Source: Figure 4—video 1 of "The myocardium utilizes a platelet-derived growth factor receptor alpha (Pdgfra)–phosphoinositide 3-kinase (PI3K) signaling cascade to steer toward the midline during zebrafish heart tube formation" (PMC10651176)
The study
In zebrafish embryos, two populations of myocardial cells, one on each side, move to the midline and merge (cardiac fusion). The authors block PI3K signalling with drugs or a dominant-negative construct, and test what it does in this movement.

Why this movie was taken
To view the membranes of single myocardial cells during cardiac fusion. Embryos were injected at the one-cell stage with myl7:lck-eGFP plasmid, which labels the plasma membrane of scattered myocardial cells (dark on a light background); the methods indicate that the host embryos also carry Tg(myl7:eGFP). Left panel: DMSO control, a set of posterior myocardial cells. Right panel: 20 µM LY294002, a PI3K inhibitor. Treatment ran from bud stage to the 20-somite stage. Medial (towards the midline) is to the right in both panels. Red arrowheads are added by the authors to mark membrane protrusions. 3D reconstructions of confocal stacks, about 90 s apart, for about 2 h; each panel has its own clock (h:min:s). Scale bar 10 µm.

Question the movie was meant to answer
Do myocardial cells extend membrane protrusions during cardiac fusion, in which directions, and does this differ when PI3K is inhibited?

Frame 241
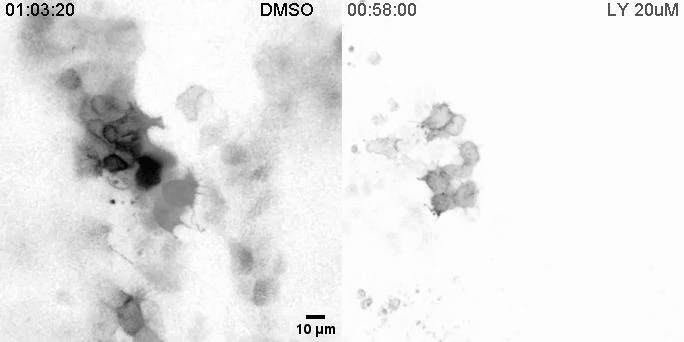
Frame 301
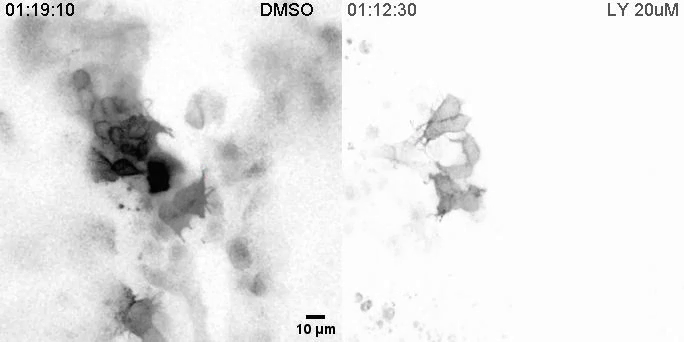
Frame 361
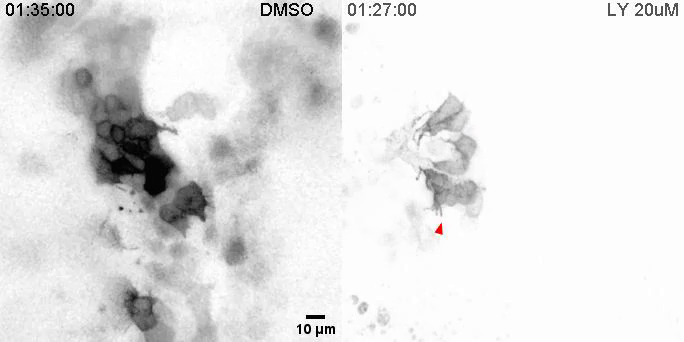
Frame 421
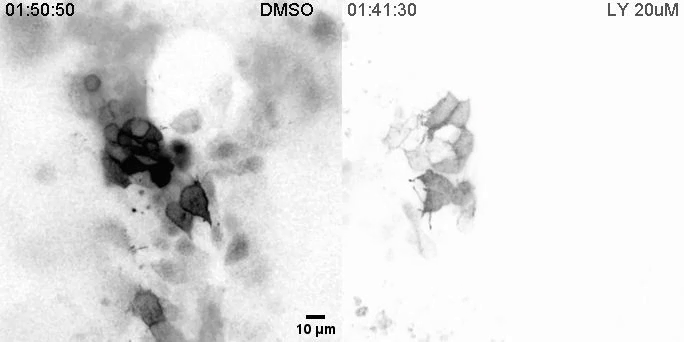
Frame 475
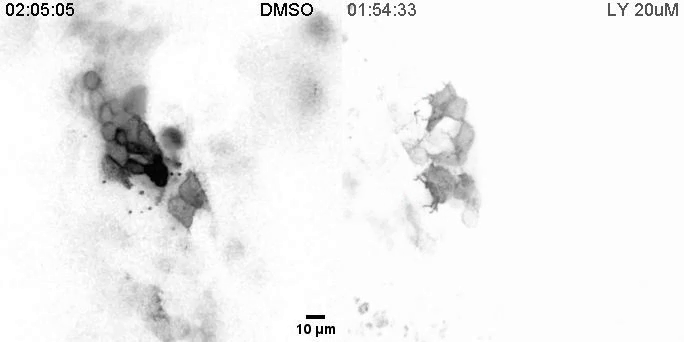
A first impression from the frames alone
A strongly labelled rounded body leaves the control cluster faster than the sheet moves. A blurred dark body emerges medial to the brightest patch from about 01:43 and is separate by 01:50:50. By 01:54 it has shifted mainly anteriorly by roughly 15 µm in about 8 min (rough estimate from the scale bar), then it nearly stops beside or over the pale midline cell. The control pair's medial advance averaged about 0.4 µm/min and had stopped by then, so this is unlike sheet movement. A blurred grey wedge lies at the same place from about 01:03, so the body may have been present below or above the sheet before it left. It could be a delaminating or extruded myocardial cell, a large bleb or fragment, or a labelled phagocyte. A single cell leaving a cohesive epithelium during fusion would be unexpected.

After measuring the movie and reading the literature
A labelled body breaks from the heart-cell sheet
In one control zebrafish embryo, a brightly labelled body about the size of a cell leaves the sheet of future heart muscle, moves about 14 µm in six minutes while the sheet stays almost still, leaves a piece behind, and stops where it overlaps a faint midline cell.

What cannot be tested comes first. Without the z-stack and nuclear, death or macrophage markers, the identity, wholeness, depth and cause of this body are unknown. It is one event in the one mosaic control embryo shown.

What is seen is firm. During cardiac fusion the myocardium moves as a cohesive sheet, at 0.233 µm/min in this paper. At 101-104 min a dark bulge appears on the medial side of the most strongly labelled patch, becomes round by 109 min and separates by 111-114 min. Its fitted centre moves about 14.5 µm anteriorly in 6.3 min, about ten times the sheet speed; a fit-free profile gives about 14 µm. Neighbouring cells, background and lateral puncta shifted at most about 2 µm in the last half hour, so drift is not the cause. A tail at 114 min becomes a separate remnant beside the patch, with small dots nearby. The body stops where it overlaps a pale, shape-changing midline cell and stays with it for at least 9 min; contact cannot be judged in a projection.

Several measurements limit the reading. The size fit hit its background limit, so 12-18 µm is rough. The largest step coincides with widening and paling, so part may be shape or depth change. The patch lost only about 33 µm² of saturated area, though it is clipped. The earlier wedge had faded before the bulge, and the origin stayed dark afterwards. The body is blurred and the stack was only about 15 µm deep, so I infer that it lies near or beyond the edge of the stack.

The best reading is that a myocardial cell, or most of one, left the sheet (about 0.5). A large pinched-off bleb (0.22), a cell sliding in the second layer seen in sections, or a labelled motile cell remain possible. Coming from the over-expressing patch, construct stress or phototoxicity is a likely but untested trigger, so I do not present this as normal development. The paper reports no apoptotic cardiomyocytes, in embryos not stated to carry the plasmid.

I saw no repeat in 3 other movies or the LY panel, with low power. The text by keyword, Fig 4, Fig 4 supplement 1 and Fig 1 supplement 4 do not report it. The nearest known work is cardiomyocyte detachment in snai1b mutants from 48 hpf, with rare extruding cells in wild type. What would be new is only the earlier stage.

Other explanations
1. Large bleb or cytoplasmic fragment pinched off an over-expressing cell: about 0.22. For: the patch stays and loses little clipped area, tail and remnant, dots, blur exaggerates size. Against: apparent width is that of a whole neighbour (but fit is rough).
2. Cell of the folding medial rim or second layer, sliding over or under the sheet while attached: about 0.13. For: a second dorsal layer at the medial edge in Fig 1 supp 4; the body is out of focus. Against: visible gap from the sheet, tail break.
3. Labelled phagocyte or other motile non-myocardial cell: about 0.10. For: fast, changing shape, pale motile cells nearby. Against: as dark as over-expressing myocardial cells.
4. Stationary deeper object revealed by drift, depth or rendering: about 0.05. Against: centre moves about 14 µm while four regions move at most about 2 µm. A depth component is not excluded.
Pulled or engulfed by the pale cell: untested. They overlap from 435 to at least 471 (about 9 min), but a projection cannot show contact, and the pale cell's identity is unknown.

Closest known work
Nearest: PMC8216718 (opened, passages). snai1b mutant cardiomyocytes extrude from the heart wall, and a few detach and stay in the pericardial cavity; from 48 hpf, needing contraction; no detached cells in 3 wild-type embryos. Same: single cardiomyocytes leave a cohesive myocardium. Differs: mutant, beating heart, about a day later. Left as new: a possible detachment during cardiac fusion, in one plasmid-injected control embryo.
PMC11234374 (opened, passages): llgl1 mutants, apical extrusion at 55-120 hpf; small numbers of extruding cells also in wild type.
PMC6329608 (not opened, abstract only): klf2 mutants, extrusion to the abluminal side.
PMC5298878 (opened, passages): single-cell tracks during fusion; no detachment in passages found.
PMC10560569 (opened, passages): coherent sheets moving towards endocardial cells at the midline; no detachment found.
PMC5374395 (opened, passages): endocardial migration to the midline; no detachment found.

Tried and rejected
Embryo drift: rejected by registration of four regions. Spliced or repeated frames: regular change every 6 frames, apart from the late contrast change. Conservation of area between patch and body: tried, came out weak (33 µm² lost), not usable because clipped. Continuity of wedge and body: not shown, the wedge fades first. Still object revealed optically: unlikely. Repeats in the LY panel and three other movies: none seen, low power. Searches for macrophage clearance, cell competition and polarity mutants gave nothing closer.

